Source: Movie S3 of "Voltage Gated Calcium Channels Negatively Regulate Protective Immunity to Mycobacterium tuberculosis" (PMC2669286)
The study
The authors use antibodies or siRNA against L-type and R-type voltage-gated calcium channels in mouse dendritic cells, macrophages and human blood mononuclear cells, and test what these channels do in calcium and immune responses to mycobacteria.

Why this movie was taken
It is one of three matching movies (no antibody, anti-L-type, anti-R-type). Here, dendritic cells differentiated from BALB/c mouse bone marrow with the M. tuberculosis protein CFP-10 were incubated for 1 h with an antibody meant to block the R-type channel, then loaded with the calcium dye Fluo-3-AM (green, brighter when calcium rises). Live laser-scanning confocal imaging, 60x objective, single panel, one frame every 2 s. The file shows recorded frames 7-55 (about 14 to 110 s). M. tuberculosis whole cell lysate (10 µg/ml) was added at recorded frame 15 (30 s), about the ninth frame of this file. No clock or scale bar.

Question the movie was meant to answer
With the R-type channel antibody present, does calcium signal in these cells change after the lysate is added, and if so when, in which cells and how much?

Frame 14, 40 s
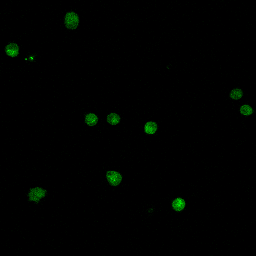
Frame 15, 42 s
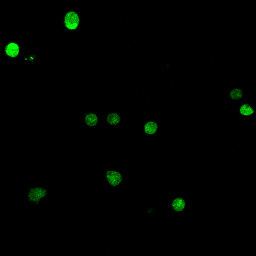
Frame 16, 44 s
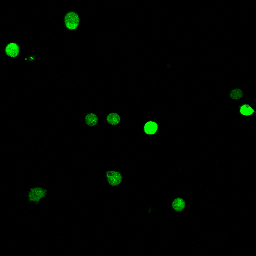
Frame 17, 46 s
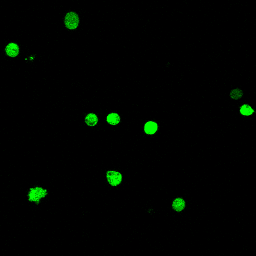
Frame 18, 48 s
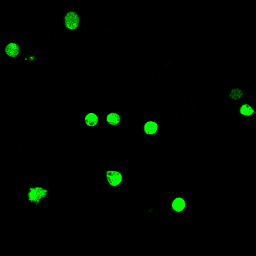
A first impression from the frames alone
Calcium onsets run roughly from the top of the field to the bottom over about 6-8 s. Seen: the uppermost and left-hand cells begin at 40 s, the lower paired cell by 42 s and the central cell at 42-44 s. The two neighbours left of the central cell climb at 44-46 s, the ragged cell and the cell beside it at 46 s, and the lower-edge cell last, at 46-48 s. The notes treated onset as a private threshold in each cell, but position predicts much of this order. Inference: a lysate front from uneven mixing, or a diffusible messenger such as ATP from the first cells, could sweep the field. The raster scan also runs across the field, but its delay within a frame cannot exceed 2 s. The silent upper paired cell breaks the order, and nine cells are few, so chance is possible.

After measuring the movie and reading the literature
Cells light up roughly from top to bottom
In one movie, nine of ten immune cells brightened after bacterial extract was added, in an order running loosely from the top to the bottom of the picture over about six seconds, but the cause is untested and uneven arrival of the extract or chance are simpler than signalling between cells.

First, what is missing: the tests that would settle the cause (a tracer, addition from the other side, perfusion, apyrase) cannot be run on these files. The one test of a fluid front that the movie allows came out against it.

What is seen holds up. In one field of dendritic cells treated with the R-type antibody, 9 of 10 cells rise after lysate, and 31 of 36 pairs of cells start in top-first order. Onsets span about 6 s, from file frame 14.2 in the two uppermost cells to 17.0 in the lowest. Row predicts onset with Spearman 0.85, permutation p 0.003; a plane with free direction gives p 0.010, and dropping any one cell keeps p at 0.010 or lower. Against it: a mid-field cell starts after two cells well below it, the silent cell sits beside an early one, and without the top two cells p is 0.09. The test was also chosen after the pattern was seen.

Simple imaging artefacts do not make the order. The scan can add at most one frame against a gradient of 3.8, and baseline brightness keeps nothing once row is accounted for.

The movie also holds a marker of the addition that the reader did not use. At about frame 12 (36 s) background and cells, silent one included, dim together, about 4 s before the first onset; the averaged trace in Figure S3 shows the same dip. Fitted band by band, this change is near-simultaneous or slightly bottom-first, as a downward scan would show it, whereas a sweep injected into the same data is recovered. So the visible disturbance did not travel down the field with the calcium onsets. It may not mark the lysate itself: liquid level, focus or stray light could do this.

It does not repeat in the 2 other movies, but neither is a fair test. In the anti-L-type movie row does not predict onset in 8 responders (p 0.63), with power of only 6 to 17%; the no-antibody movie has too few responders.

Uneven arrival of lysate added to private delays remains the likeliest account, at about 42%, because distant cells start nearly together. Chance order in nine cells is close behind (36%). A messenger such as ATP (18%) fits the simultaneous disturbance and the rough speed, as in microglia, but distance from the first cell predicts onset poorly. The paper passages and figures examined do not report timing by position. The lesson is modest: latencies in this field should not be read as purely cell-intrinsic without a delivery control.

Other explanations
1) Private latencies, order by chance, about 36%. For: the disturbance is near-simultaneous everywhere; anti-L-type shows no order, though underpowered; one field, nine cells, pattern chosen after looking; a silent cell beside an early responder; p 0.09 without the top two. Against: p 0.003 to 0.01; any single cell can be dropped.
2) Diffusible messenger such as ATP, about 18%. For: cells mostly not touching; a simultaneous disturbance with later ordered onsets is compatible with it; about 34 pixels/s is very roughly 25 um/s if a round cell is about 11 um wide (inferred, no scale bar), faster than 10.4 um/s in microglia and the diffusive 9.3 um/s in astrocytes, near their 22.6 um/s gap-junction phase. Against: distance from the earliest cell predicts onset weakly (rho 0.40, p 0.29; r 0.59 from the top cell, 0.46 from the upper-left cell); several separated starters. Untested: apyrase, perfusion.
3) Baseline brightness, about 3%. Rho with onset 0.70, but partial 0.06 given row; row given baseline 0.68. Brightness and row are correlated (0.80), so nine cells separate them poorly.
4) Raster delay, about 1%. At most 1 frame against a gradient of 3.8; the likely downward scan makes the trend stronger (r 0.91), the opposite leaves r 0.78, p 0.015.

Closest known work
Nearest opened: PMC5553643 (passages), calcium waves between separated BV-2 microglia by ATP/ADP at 10.4 um/s. Same: sequential onsets in non-touching immune-type cells. Differs: one cell poked, known source, apyrase blocks it. What is left as new here: only an ordered onset in one field of dendritic cells after lysate, cause unknown.
PMC5640625 (passages opened): astrocyte waves, 22.6 um/s near and 9.3 um/s by ATP diffusion; differs: gap-junction network, mechanical source.
PMC2669286 (source, passages opened): same movie, no spatial order reported.
PMC2857883 (search only, not opened): ATP waves in epithelial monolayers.
PMC4411123, PMC4010530, PMC5056721 (search only, not opened): later channel work by abstract; no spatial timing in the openings.
Searches for mixing-front artefacts and dendritic cell timing returned nothing relevant, which is weak evidence of absence.

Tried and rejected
Repeated frames: none. Cell movement at onset: about 1 pixel or less. Raster delay: too small. Baseline brightness: no effect left given row. Background dimming as a downward front: rejected, with an injected sweep as positive control. Background recovery: no clear top-to-bottom order. Cell dip vs row: none. Decay time vs row: rho 0.61, p 0.08, inconclusive. Within-cell direction: one cell only, not interpretable. Anti-L-type comparison: underpowered.

